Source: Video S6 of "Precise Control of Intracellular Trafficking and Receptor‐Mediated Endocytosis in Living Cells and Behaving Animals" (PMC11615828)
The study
The authors build a tool meant to tether chosen vesicles to cytoskeletal tracks on demand. One half of an inducible dimerizing pair (FKBP) is put on a vesicle marker and the other half (FRB) on a microtubule-binding protein; rapamycin makes the two halves bind each other. They test what this does to vesicle movement.

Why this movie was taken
It compares the tagged marker protein with the organelle it labels. A COS7 cell expresses EMTB-CFP-FRB (on microtubules, not shown) and LAMP1-mNeon-FKBP (green, lysosome marker), and is stained with LysoTracker dye (red, lysosomes). Columns: LAMP1, LysoTracker, merge. Top row: fluorescence. Bottom row: coloured tracks on black under the same labels; the paper's similar figures show mean-speed trajectories, but no colour key is visible in the first or last frame. Rapamycin (100 nM) is applied; the time of addition is not stated in the legend. One frame every 2.5 s, clock 0 to 145 s. Scale bar 10 µm.

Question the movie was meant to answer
How do LAMP1-positive structures and LysoTracker-stained lysosomes move over the recording, and does rapamycin affect the movement of either one?

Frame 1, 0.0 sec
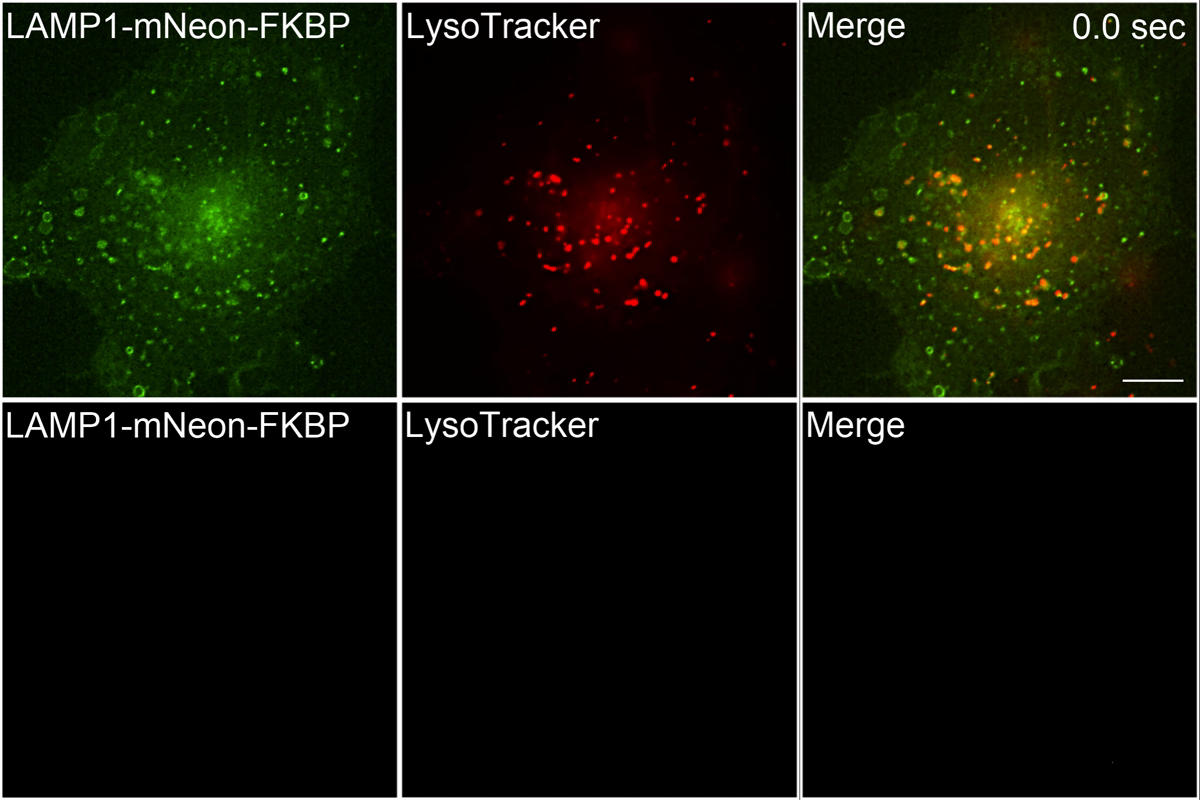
Lysosomes and late endosomes in this COS7 cell normally travel along microtubules in short runs, pulled outward mainly by kinesins and inward by dynein, with pauses and confined jiggling between. LAMP1-mNeon-FKBP marks their limiting membrane, presumably with FKBP facing the cytosol, whereas LysoTracker accumulates in acidic lumens. EMTB, the microtubule-binding part of ensconsin, carries FRB but has no motor activity. Rapamycin should therefore crosslink LAMP1-bearing membranes to the microtubule lattice as a passive anchor. The test is whether this anchor can resist the motors, and whether the acidic organelle is held along with its tagged membrane protein.

At the start, the two markers overlap only partly. Many compartments around the cell centre carry both, so they are probably mature, acidic lysosomes. Numerous outlying LAMP1 puncta have little LysoTracker and may be less acidic endosomes or LAMP1 carriers. Several larger LAMP1 rings toward the cell edge look like swollen vacuoles seen in cross-section, mostly without dye-filled lumens. The central LAMP1 haze probably includes Golgi-region or out-of-focus membrane.

The track panels are still essentially empty, so a single time point cannot show whether these organelles are moving or already tethered.

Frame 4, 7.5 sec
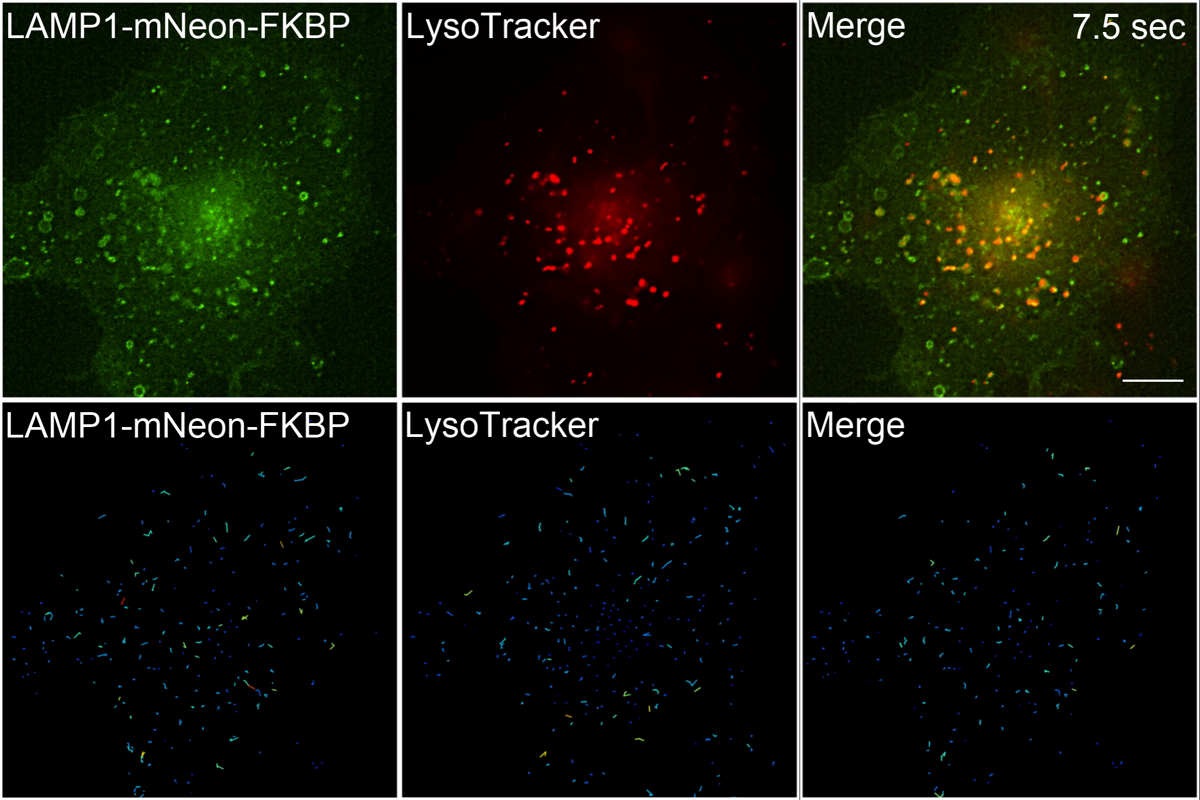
The acidic organelles are still mobile in this short interval, although most take only small steps. Around the cell centre, LysoTracker-filled lysosomes largely hold their positions and leave dot-like tracks, while many peripheral LAMP1 and LysoTracker structures leave longer, sometimes bent paths. One outlying lysosome near the lower edge appears to creep, run a few micrometres at about 1 µm/s, then stall. That stop-and-go pattern fits a motor-driven microtubule run better than diffusion. The large LAMP1 vacuoles barely shift, perhaps because of their size and drag.

This contrast resembles untreated cells in other work, where perinuclear lysosomes are more confined than peripheral ones, so central stillness need not mean tethering. The lengthening tracks are accumulated path, not acceleration. Peripheral LysoTracker tracks suggest that some outlying compartments hold weak dye, so more of them may be acidic than I implied earlier. No change attributable to rapamycin is visible so far; probably it has not yet acted.

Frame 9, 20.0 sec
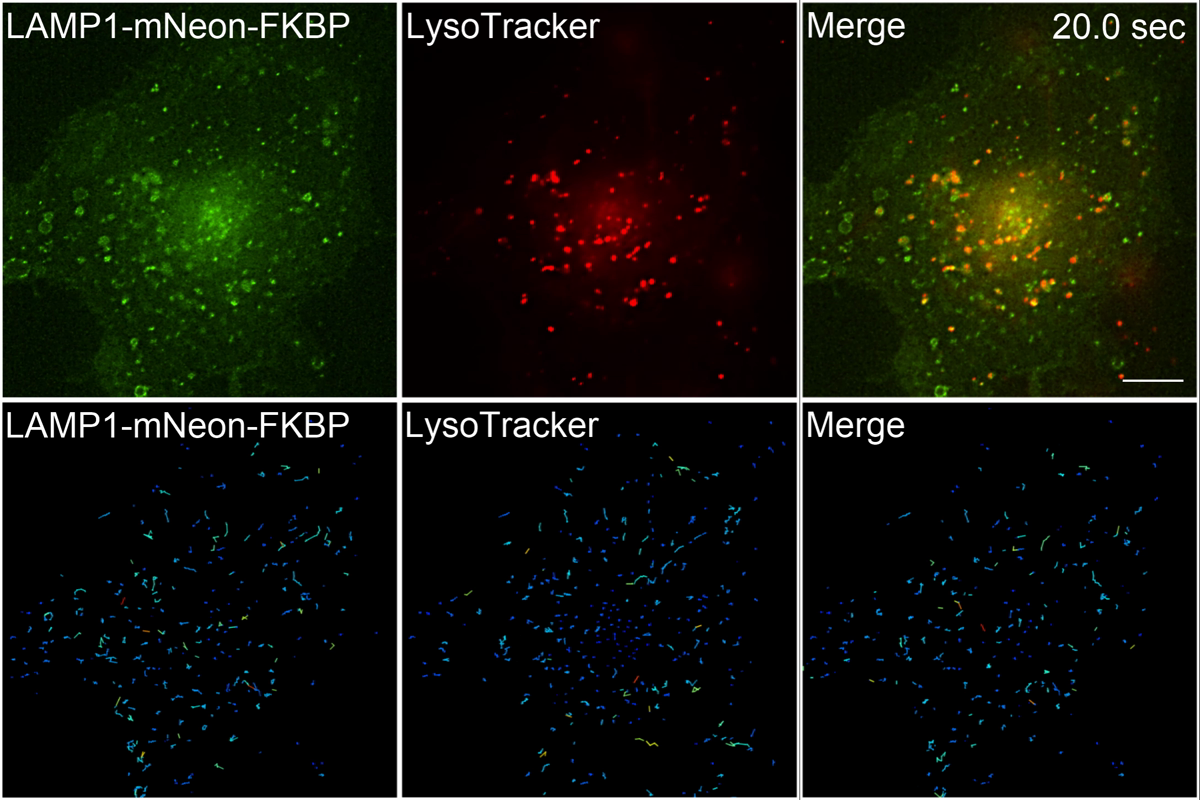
Motor-driven transport continues, so rapamycin has not visibly stopped either population by 20 s. A few outlying LysoTracker-positive compartments extend their tracks by several micrometres along smooth, sometimes curved paths, most clearly near the lower edge and just above the central cluster. Such directional runs fit cargo following microtubules. New elongated tracks also appear in the merge panel; if this panel selects double-labelled objects, some acidic lysosomes are still travelling with their tagged membrane protein.

Most compartments add only short, tangled steps. Lysosomes below the cell centre shift by roughly a micrometre and rearrange among their neighbours, while those nearest the centre still leave dot-like tracks and the large LAMP1 vacuoles stay put. Crowding, opposing motors or early tethering could all produce such confinement, but it was already present at the start. Many older tracks have stopped growing, which could mean stalling or simply that the organelle was lost from tracking, so this is not yet evidence of anchoring.

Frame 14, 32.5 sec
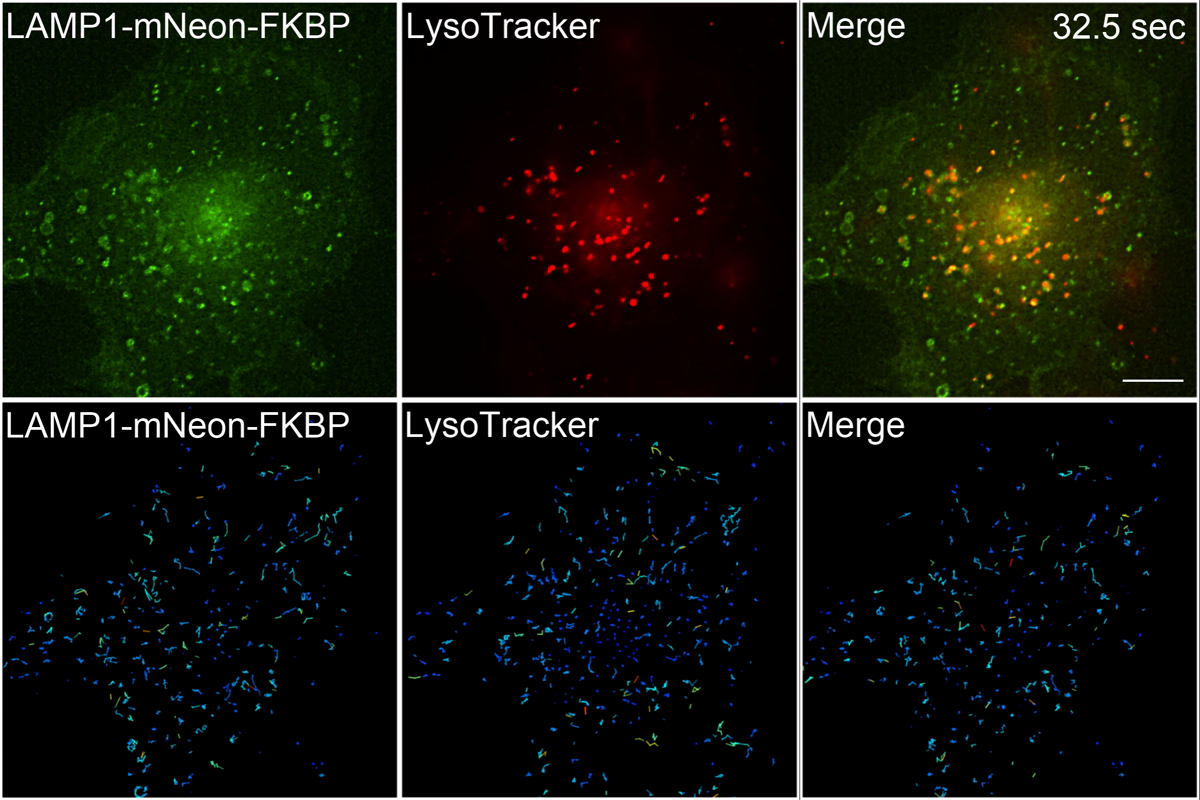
Lysosome transport remains stop-and-go, with no sign of a general rapamycin-induced arrest by 32.5 s. One acidic lysosome below the central cluster barely moves until about 30 s, then covers roughly 2–3 µm by the next frame, about 1 µm/s. A sudden run after a pause fits motors engaging on a microtubule, and shows that stillness lasting several seconds is not proof of tethering. Elsewhere, a peripheral track near the top edge lengthens, and a few other short, fast segments appear.

Most other compartments make small local moves. Lysosomes in the group beside the cell centre rearrange and spread slightly, while the most central tracks stay dot-like and the large LAMP1 vacuoles barely shift. LAMP1 and LysoTracker tracks both continue to grow, so neither population is selectively arrested. Either too few FKBP–FRB links have formed to overcome the motors, or rapamycin has not yet been added.

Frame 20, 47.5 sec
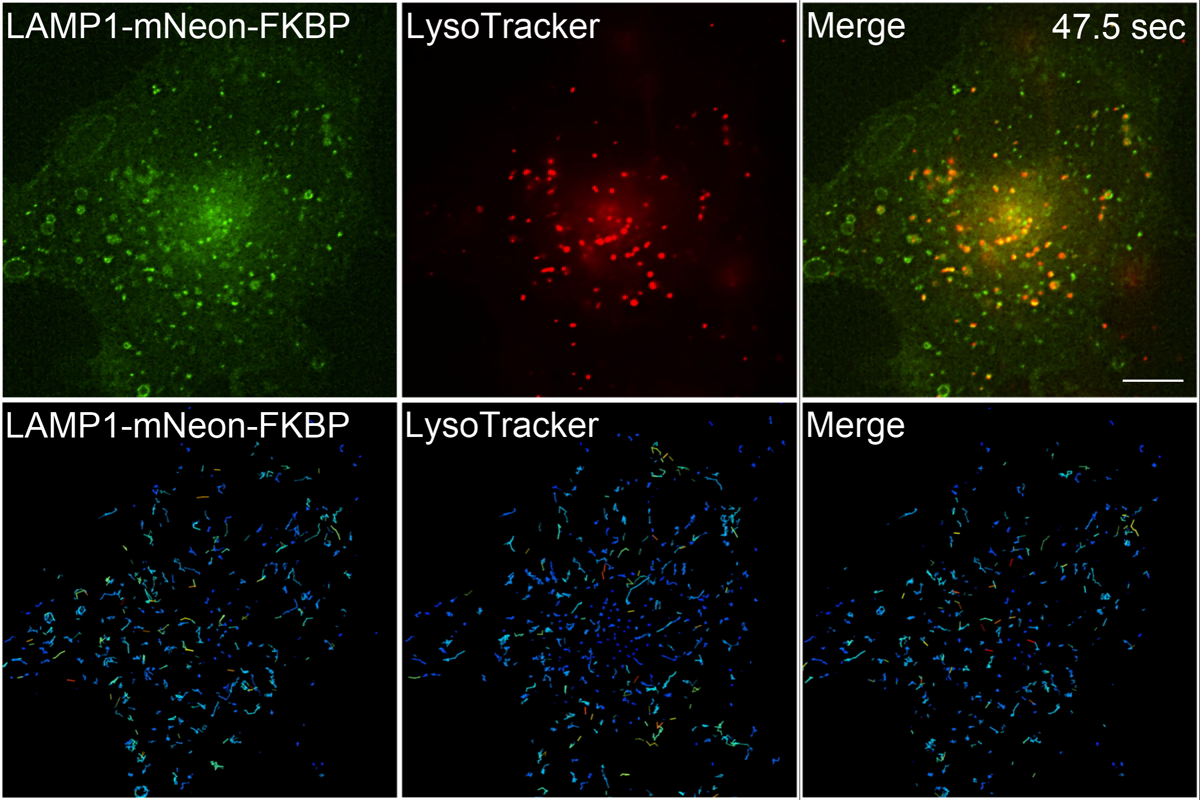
Motors still carry lysosomes after 47.5 s, so neither population has been arrested. The clearest run is a small acidic lysosome that appears just below the central group at about 30 s, travels some 6–7 µm toward the lower cell edge between 32.5 and 45 s, with one burst of about 1.3 µm/s, and then pauses next to a larger, stationary lysosome. This directed outward run fits kinesin on a microtubule and shows delivery from the edge of the confined pool to the periphery.

LysoTracker-positive objects just outside the quiet centre also lay down a long, curved path and a new short, straight one, and new runs appear in the LAMP1 and merge tracks, so tagged membranes are moving too. Most other compartments stay in local, tangled motion and the central tracks remain dot-like, so this mix of runs and confinement has not shifted toward tethering.

A faint LAMP1 outline, several micrometres across, becomes more distinct near one cell edge while lacking LysoTracker. It is probably a ruffle or fold carrying surface LAMP1, or possibly a large endocytic structure, rather than an acidic lysosome.

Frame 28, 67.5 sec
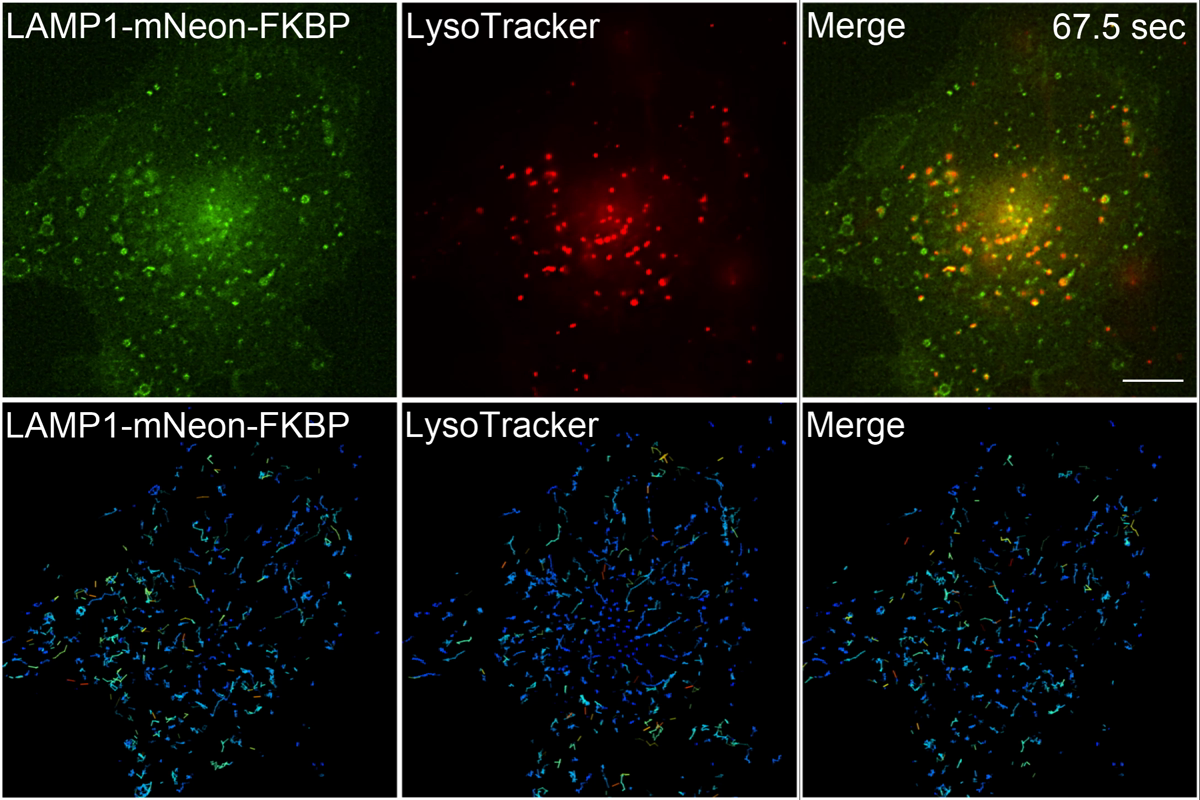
Motors still move both LAMP1-bearing and acidic compartments, so rapamycin has not caused a visible general arrest by 67.5 s. The small lysosome that had paused below the centre starts again after 52.5 s and covers about 7 µm outward in two steps, at roughly 1.5 µm/s, then stays nearly still near the lower cell edge for about 10 s. A run, a pause and a second run in the same direction fit kinesin-driven delivery to the periphery. The stillness that follows is ordinary and need not be tethering.

Longer LysoTracker paths now run roughly radially around the quiet centre, as expected for microtubules fanning out from a central organizing site. The acidic group beside the centre spreads by about a micrometre, while many central lysosomes and large LAMP1 vacuoles barely move. New LAMP1 tracks also include short, fast segments, so the tagged membrane is not selectively held.

The large LAMP1 outline near the cell edge persists at the same site, with its contour flickering from frame to frame. Lasting for more than 30 s, it is more stable than a passing ruffle, so a broad fold or a flat membrane compartment is more likely.

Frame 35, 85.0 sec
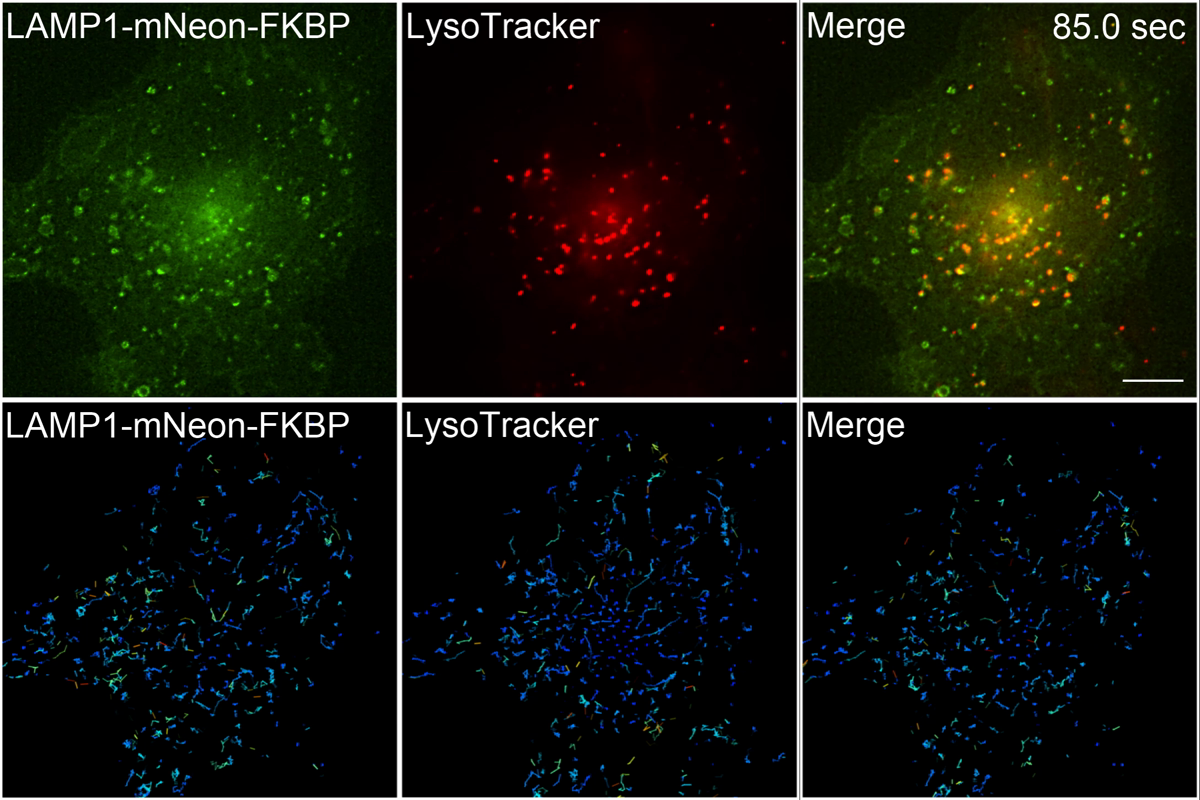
Lysosome transport keeps its earlier pace up to 85 s, with no real sign of slowing. In the 17.5 s since 67.5 s the acidic lysosomes shift by a median of about 0.4 µm, much as in earlier windows of similar length, and about one in ten moves more than 2 µm. Those just outside the cell centre rearrange as much as at any time so far, and one outlying lysosome creeps about 2.4 µm toward the cell edge. The most central ones stay more confined, as they have from the start. LAMP1-bearing membranes also keep jiggling and relocating as before, while the large LAMP1 vacuoles hold their places and remain complete rings.

Several longer LysoTracker paths above the centre have dimmed or vanished. Correcting my earlier reading, the track panels show only about the last minute of motion, with older paths fading out, rather than a complete record. The loss of old paths is therefore expected and does not mean that the organelles have slowed.

A broad LAMP1 outline remains near the upper cell edge, without LysoTracker.

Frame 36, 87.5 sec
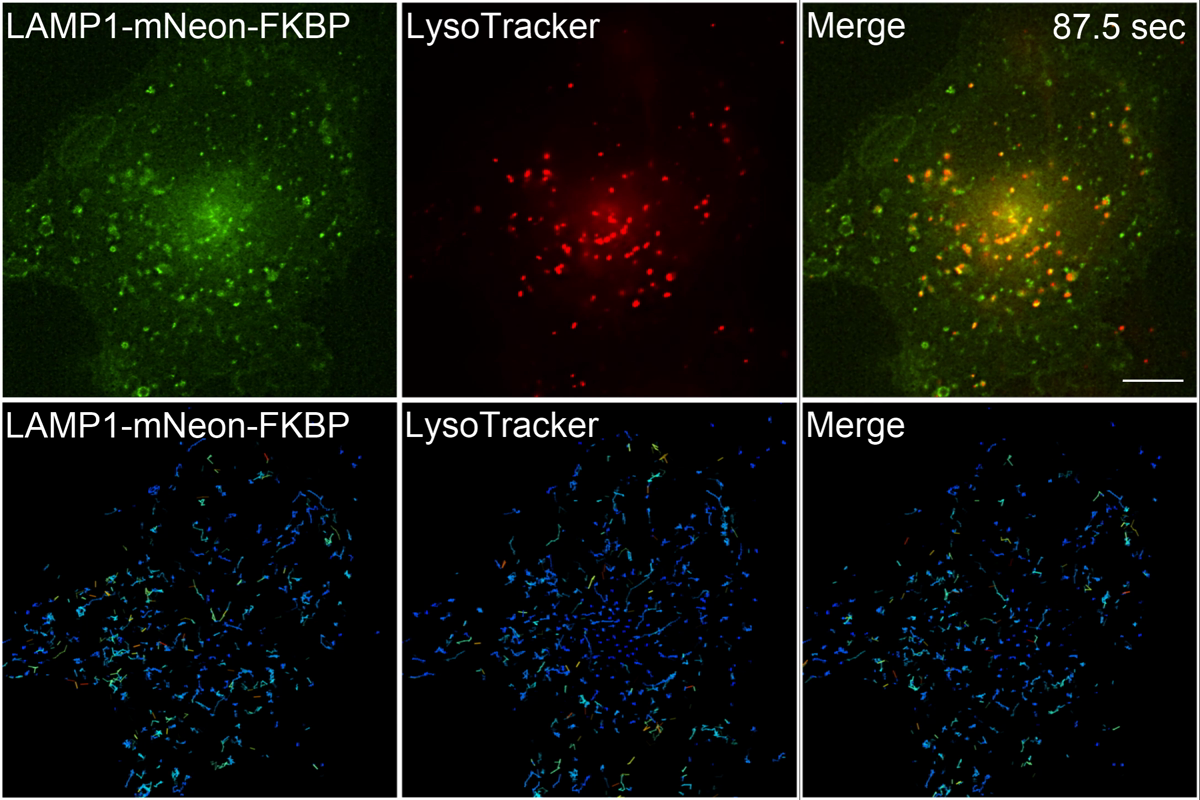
Nearly all the lysosomes I can follow are paused or confined in this 2.5 s step. A motor run at about 1 µm/s would carry one roughly 2.5 µm, yet no acidic lysosome I can follow moves as much as 1 µm. The LAMP1-bearing membranes are also slightly quieter than in any earlier step, so the tagged membrane and the acidic organelle behave alike. This could be the beginning of FKBP–FRB tethering, but it lies only just outside the earlier range, and ordinary pauses look the same over one step. The step therefore doesn't show a rapamycin effect.

The large LAMP1 vacuole at the cell's side edge is the exception to the general stillness: its rim, a complete ring until now, becomes fainter and uneven, which could be a change in its membrane or a tilt out of focus. The broad LAMP1 outline near the upper cell edge becomes sharper for this frame. It lacks LysoTracker and says little about lysosome transport.

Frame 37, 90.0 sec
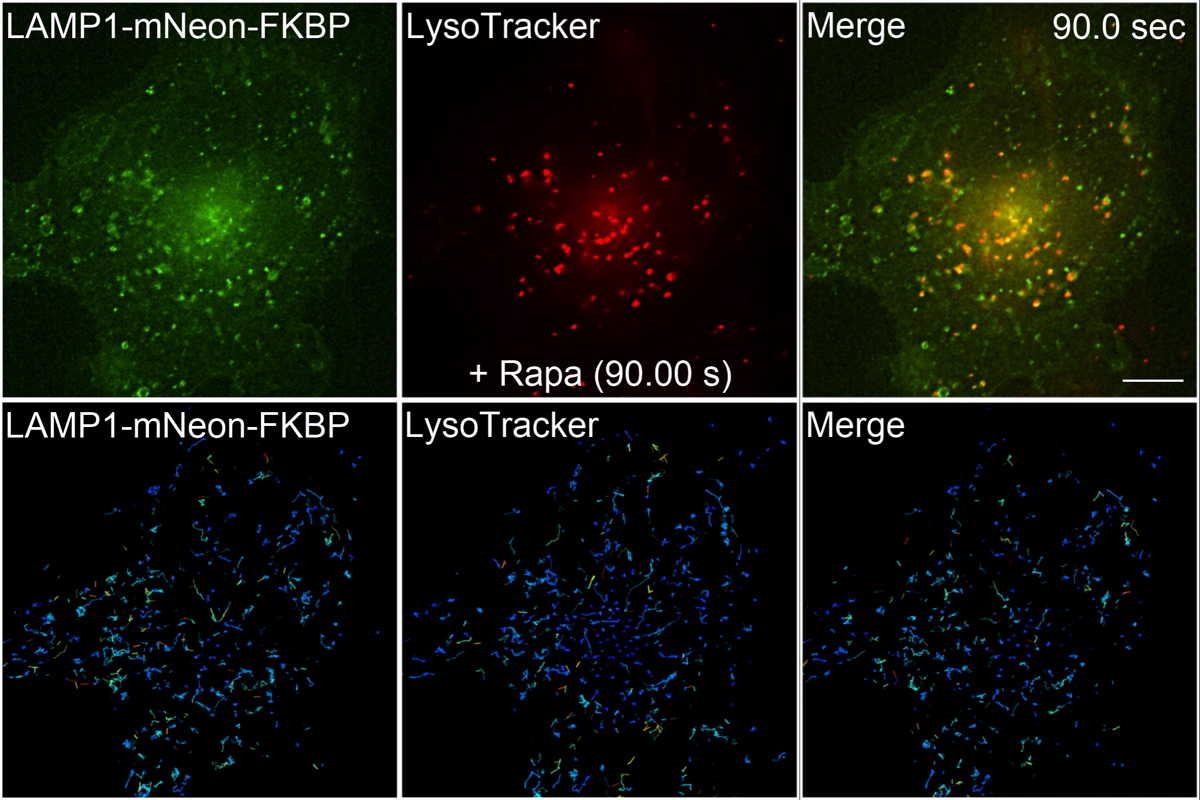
Rapamycin enters the experiment now, marked by "+ Rapa (90.00 s)" as the clock reaches 90 s. LAMP1-bearing membranes are already moving less in this step than in any step before 85 s, in the centre and periphery alike. No acidic lysosome I can follow moves more than about 0.6 µm, although this is less distinctive because earlier LysoTracker steps were sometimes nearly as quiet. The previous step was also slightly quiet, so the change seems to begin at or just before the label. The drug must mix, cross the plasma membrane and bridge FKBP on LAMP1 to FRB on EMTB, so either binding is very fast or the label follows the actual addition by a frame or two. One or two quiet steps could also be chance; a real effect must persist.

The central confinement and pauses seen up to 85 s belong to untreated transport, so the test is whether the runs and local jiggling outside the centre are lost.

The LAMP1 outline near the upper edge begins to look beaded, and the rim of a vacuole at the side of the cell becomes less even, so LAMP1 may be starting to redistribute within these membranes.

